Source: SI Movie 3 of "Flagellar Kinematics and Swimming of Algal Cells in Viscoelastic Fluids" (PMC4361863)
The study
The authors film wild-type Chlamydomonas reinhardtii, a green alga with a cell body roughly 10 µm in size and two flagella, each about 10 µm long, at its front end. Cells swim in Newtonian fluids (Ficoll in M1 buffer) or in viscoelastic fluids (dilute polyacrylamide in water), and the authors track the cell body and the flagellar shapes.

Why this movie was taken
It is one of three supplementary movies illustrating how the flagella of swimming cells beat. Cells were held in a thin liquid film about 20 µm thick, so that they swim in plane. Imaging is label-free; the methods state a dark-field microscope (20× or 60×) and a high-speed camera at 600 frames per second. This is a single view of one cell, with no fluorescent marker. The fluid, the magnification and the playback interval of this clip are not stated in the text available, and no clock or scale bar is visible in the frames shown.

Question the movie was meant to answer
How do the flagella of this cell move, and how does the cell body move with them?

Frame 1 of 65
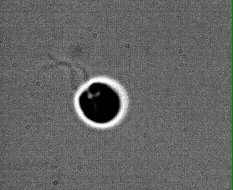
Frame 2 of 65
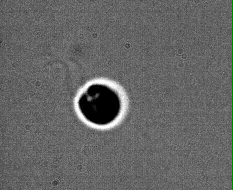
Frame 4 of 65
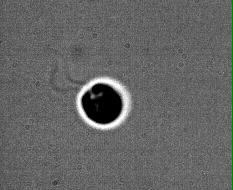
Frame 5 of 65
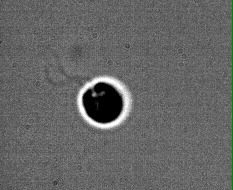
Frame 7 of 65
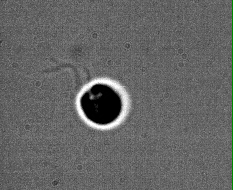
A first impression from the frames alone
A nominally wild-type cell swims tail-first by sustained undulation of both flagella instead of breaststroking. Seen: both flagella stay ahead of the cell and carry alternating bends from base to tip (e.g. 4-5-6-7-8). The same sequence repeats about ten times, and the body ends about 45% of its diameter further from where the flagella point. No breaststroke appears. Established: wild-type Chlamydomonas normally swims flagella-first with an asymmetric stroke, and calcium entry in photoshock or mechanoshock gives a symmetric reverse waveform. The background mentions no reversal. Inference: the cell is in a calcium-type reverse state, triggered perhaps by illumination, confinement in the film, contact or the polymer. If such episodes are pooled with breaststrokes, they would bias fluid-dependent frequency and speed statistics.

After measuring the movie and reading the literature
Algal cell backs up using whip-like flagellar waves
In the one clip of this kind, a single green alga sends side-to-side waves down both flagella together for ten beats and is slowly pushed tail-first, a "wave" gait that the authors themselves describe and leave out of their measurements, and that resembles the well-known reverse mode of Chlamydomonas.

What is untested comes first. This is one cell in one trimmed clip, with no calcium measurement, no genotype, no onset or end, and no proper fluid tracers. Cause and generality are therefore open.

What is seen: the first reader's description holds. Throughout 65 frames both flagella stay in front of the cell and carry alternating bends outward. A phase-averaged view shows them bending to the same side together. The signal oscillates at 94 Hz (at 600 fps) at all 12 distances tested, its phase falling steadily by about 180 degrees from base to tip. Separate tracking puts the two flagella within 6 degrees of each other, though that test barely beats its null and is only supportive. A rear-side control was also imperfect at 5 of 12 distances.

The body rocks 2 px and 10 degrees per beat and ends 18 px further from where the flagella point. All ten cycles move it backward, also after drift is subtracted. The same tracker finds flagella-first swimming in 2 of 2 other clips, with a 6 px axial surge at 55-65 Hz, so it can detect the opposite case. The sharp specks are fixed; one blurred blob moves 6 px, which accounts for a fifth of the retreat. The first reader's 45% of diameter is 49% of the dark body or 35% of the halo.

The supplement settles most of the question. The file is SIWave, captioned as flagella beating "in the same direction (no mirror symmetry about the centerline) by propagating bending waves" with modest locomotion. SI Fig. 4b plots a weak peak near 95 Hz at 1 mPa.s. Main Figs 1-5 show only the regular stroke. The worry that such cells bias the statistics is contradicted: the authors discarded other gaits by their spectra. I did not find the tail-first direction or any link to shock stated.

That remainder is familiar. Wild-type Chlamydomonas reverses with a symmetric waveform in photoshock and mechanoshock, with calcium and CAV2, and also spontaneously; move-backwards-only mutants do so permanently. That this cell is in that state is inference. Parallel coordination is in the caption, and I remember it from Ruffer and Nultsch, whom I could not open. A real observation, already in the source paper, with little left as new beyond direction and step size in one cell.

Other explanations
1. Breaststroke seen edge-on (<2%). For: the flagella lie close together. Against: bases resolved side by side; 2 of 2 breaststroke clips show a 5.9 px axial surge and net forward motion, this one at most 0.5 px and net retreat; 94 versus 55-65 Hz.
2. Passive film drift (<5%). For: one blurred blob moves 6 px and is the only possible tracer. Against: 80% of the retreat survives subtraction and 10 of 10 corrected cycles go backward. The blob's depth is unknown and the cell may stir it.
3. Waveform mutant (about 3%). For: mbo mutants swim backward with a symmetric waveform; this cell was not genotyped. Against: cells stated wild type.
4. ptx1-like antiphase "freestyle" (about 3%). For: parallel bending and raised frequency, 82 Hz. Against: that is an attenuated ciliary stroke of held mutant cells; here the flagella are held in front and undulate.
5. Damaged or dying cell (about 4%). For: the SI groups wave and dead cells by their high, spread spectra. Against: 10 regular cycles.

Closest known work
PMC4361863 (source, opened) is nearest: same movie, gait, frequency and coordination. Left over: the tail-first direction and per-beat size, n = 1 cell.
PMC11621555 (opened): wild-type symmetric waveform, reverse swimming, calcium/CAV2, also spontaneous; inter-flagellar phase not treated in the passages read.
PMC11151096 (opened): bright light converts the waveform and reverses swimming; mbo mutants do so permanently. Differs: mutants.
PMC7616080 (opened): ptx1 antiphase breaststroke, 82 Hz, cites Ruffer and Nultsch's "parallel coordination". Differs: mutant, held cells, not a reverse gait.
PMC7616082 (opened): pusher-like shocks in an octoflagellate; says Chlamydomonas escape responses last 0.2-1.0 s. Different species.
PMC7017343 (opened): shock reverses beating direction but not wave propagation. Different species.
PMC2113042 (Segal 1984): tried, not in the open collection.
Ruffer and Nultsch 1995/1998 are remembered as reporting mostly parallel coordination in shock responses; not opened, so a lead only.

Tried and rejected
Minimum-based tracking of the blob failed because the cell halo entered the window; replaced by a Gaussian fit. Unsigned body speed peaks at 187.5 Hz, twice the beat and not the authors' 95 Hz, because lateral rocking dominates; the displacement peak at 94 Hz does match. The spectral peak of axial displacement is at 61 Hz, small (0.53 px) and unexplained. Pair correlation of the flagella is only marginally above its null. Speed in um/s is not claimed, as there is no scale bar. Searches for shock-response parallel coordination in Chlamydomonas gave no direct open paper.

